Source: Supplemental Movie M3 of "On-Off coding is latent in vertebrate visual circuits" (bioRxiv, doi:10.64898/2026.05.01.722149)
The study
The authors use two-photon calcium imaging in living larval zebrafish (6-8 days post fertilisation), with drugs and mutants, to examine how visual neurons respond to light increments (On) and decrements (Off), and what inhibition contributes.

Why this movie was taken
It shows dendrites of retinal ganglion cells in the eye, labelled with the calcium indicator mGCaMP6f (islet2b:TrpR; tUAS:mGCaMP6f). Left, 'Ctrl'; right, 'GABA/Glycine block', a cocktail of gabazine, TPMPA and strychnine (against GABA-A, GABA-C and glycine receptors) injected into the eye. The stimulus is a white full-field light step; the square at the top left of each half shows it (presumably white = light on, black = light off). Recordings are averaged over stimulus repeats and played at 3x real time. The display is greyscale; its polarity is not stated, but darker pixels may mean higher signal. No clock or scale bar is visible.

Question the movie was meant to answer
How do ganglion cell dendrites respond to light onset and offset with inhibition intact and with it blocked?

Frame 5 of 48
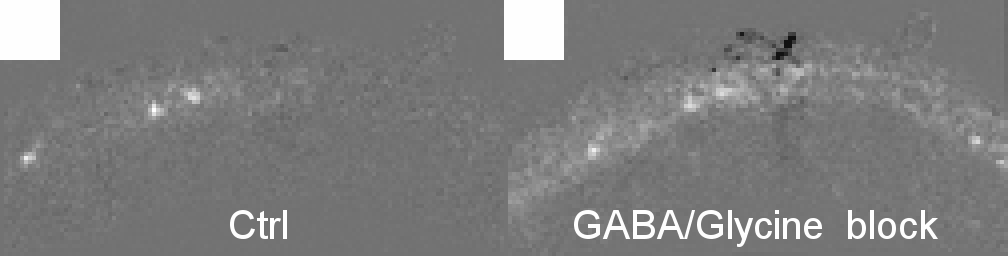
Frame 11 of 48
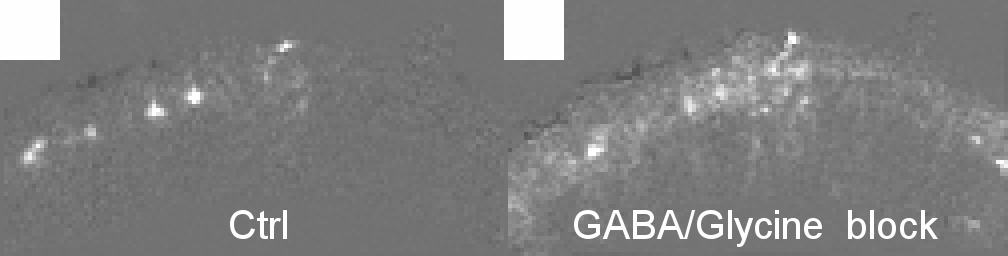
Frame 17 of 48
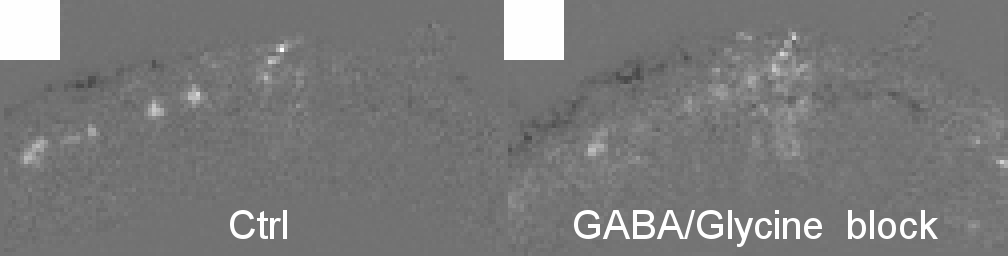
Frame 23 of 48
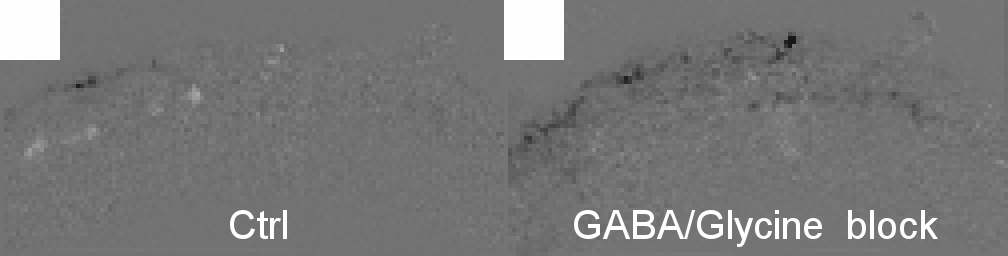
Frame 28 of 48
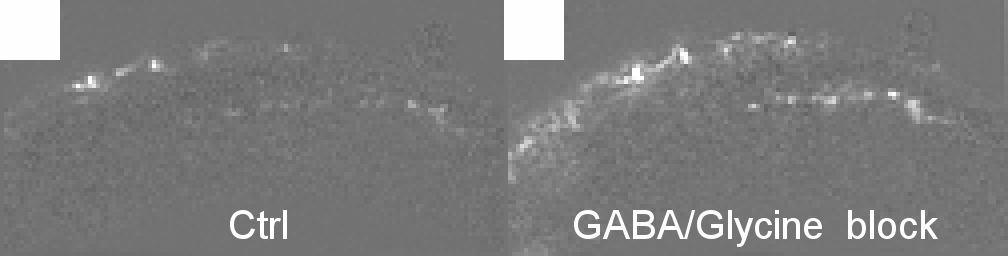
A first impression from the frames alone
The crest process responds late, and its changes repeatedly run from tip to shaft, including an Off signal that appears first in the arch, then the tip, then the shaft. Frames: under block the process is still dark at frame 5, brightens at the tip at frames 7-9 and along the shaft by frames 11-13. It darkens at the tip first near frames 18-21. After offset, mid-flank foci rise at frame 26, the crest arch near frame 28, the tip near 29 and the shaft near 30. The tip then turns dark first around frame 41. Earlier notes gave parts of this order, but not its recurrence across transitions or the arch's place in the Off sequence. Knowledge: passive voltage spread along a short dendrite should be far faster than several imaging frames. Inference: calcium may enter distally and spread or clear slowly, or input may arrive at different times along the branch. Stimulus-locked motion of a thin bright object, or an overlapping second dendrite, could imitate it.

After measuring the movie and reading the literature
One retinal branch brightens tip-first at light-on
In the one zebrafish retinal ganglion cell branch that could be traced, the calcium signal after light-on rises about 0.3 seconds later a few micrometres below the tip, clearly in the control recording and more weakly with inhibition blocked, while the order after light-off is small and uncertain and the final fading shows none.

What is untested comes first: the movie cannot show whether this is one continuous neurite, when its inputs arrive, or whether other cells do the same. The evidence is one process in one field, seen in control and under block.

The movie shows a short oblique process at the outer edge of the ganglion cell dendrite layer. The first reader saw changes run repeatedly from tip to shaft. I traced it at native resolution and compared normalised rise and fall times, because each pixel is displayed relative to its own average, so the moment it crosses grey is not a latency.

The process is late: half-rise at frames 6.5-8.3 under block, against 4.3 for fast On foci. In control the tip leads the shaft by about two frames or more, and the gradient survives background subtraction and removal of the outermost pixel. Blocked inhibition is therefore not needed. Under block the same tendency is weaker: with the two edge pixels dropped the raw slope no longer excludes zero, though the background-subtracted one does. A bright spot below the shaft responds before either. The tip also falls earlier after light-on.

At light-off the result turns on two edge pixels. With them there is no order; without them the tip leads by about one frame (0.18 frames per pixel, 0.09-0.29), as the reader said. The arch leads by half a frame to one frame. The final fading has no order (-0.02, -0.33 to 0.33): the tip seeming to darken first at frame 41 is mainly a grey-crossing effect, and clipping adds uncertainty.

Two local kinetics, from different inputs or overlapping dendrites, fit the control data well: two waveforms capture 96% of variance and the switch is abrupt in places. Early and late crossings instead prefer a gradual line, as slow calcium spread would give. On and Off slopes cannot be told apart without the edge pixels in the raw data, so they do not decide between these. Motion as sole cause is disfavoured in control but less securely in block.

The paper reports polarity, not timing within a branch. Kinetics differing along a dendrite are known in mouse starburst cells. This is a small, unreplicated instance in zebrafish. Sparse labelling with a membrane marker and unsmoothed single trials would settle whether it is one neurite.

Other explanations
1. Calcium enters near the tip and spreads or clears slowly, or the shaft is simply slower for any input. About 30%. For: control slopes widen from 20 to 80% crossing (0.22, 0.49, 0.89); edges dropped, block Off does the same (0.07, 0.18, 0.31); about 4 um in 0.3-0.4 s is an order compatible with modelled calcium spread under 5 um (PMC3192802). A weak late column beneath (block 5.9-8.7) might be the same cell. Against: step-like centre of mass; fast base; no order in Off decay.
2. Display effects: clipping, averaging, neighbours, edge pixels. About 15%. For: block raw slope loses significance without edge pixels, and only 5 unclipped pixels remain. Against: control, which has little clipping (0-4 pixel-frames per pixel), keeps the gradient, and background subtraction strengthens it.
3. Stimulus-locked motion. About 15%. Against: the control soma ring follows the crest trace at 3.4 units against 196 (1.7%), where a simulated shift predicts about 6%. For: in block, shift coefficients correlate with the crest trace (-0.62, 0.55), and the two late edge pixels could be an edge effect. The test is approximate, and local motion is untested.

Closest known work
Nearest: PMC9674338 (opened, passages): glutamate input along single mouse starburst dendrites is more transient distally and more sustained proximally. Same: kinetics differ along one dendrite, faster-decaying distally. Differs: amacrine cell, glutamate sensor, 60-80 um scale. Left as new: a calcium instance over a few um in one zebrafish ganglion cell process. PMC3192802 (opened, passages): model of calcium spread limited to under 5 um; not retina. PMC7416113 (opened, passages): same mGCaMP6f line, dendrites and somata by ROI; no within-branch timing in passages read. PMC3664767 (opened, passages): On and Off dendrites of single larval zebrafish ganglion cells differ in chloride reversal; no calcium timing. PMC7069718 (search results only): mouse direction-selective ganglion cell dendrites.

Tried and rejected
My first reading, that Off reaches tip and shaft together, was withdrawn: it rested on 2 of 14 pixels. Grey-crossing times as latencies were rejected. Sliding plane fits: control crest On-rise slopes 0.55-0.73 frames/px, unmatched more than 8 px away with R2 above 0.5; in block the same fit did not single out the crest (R2 at most 0.21). The unclipped-only block test has 5 pixels and is uninformative. Control Off order is mostly too weak. The light square turns black at frame 31, after Off responses start near frame 26, so it is not used as a clock.

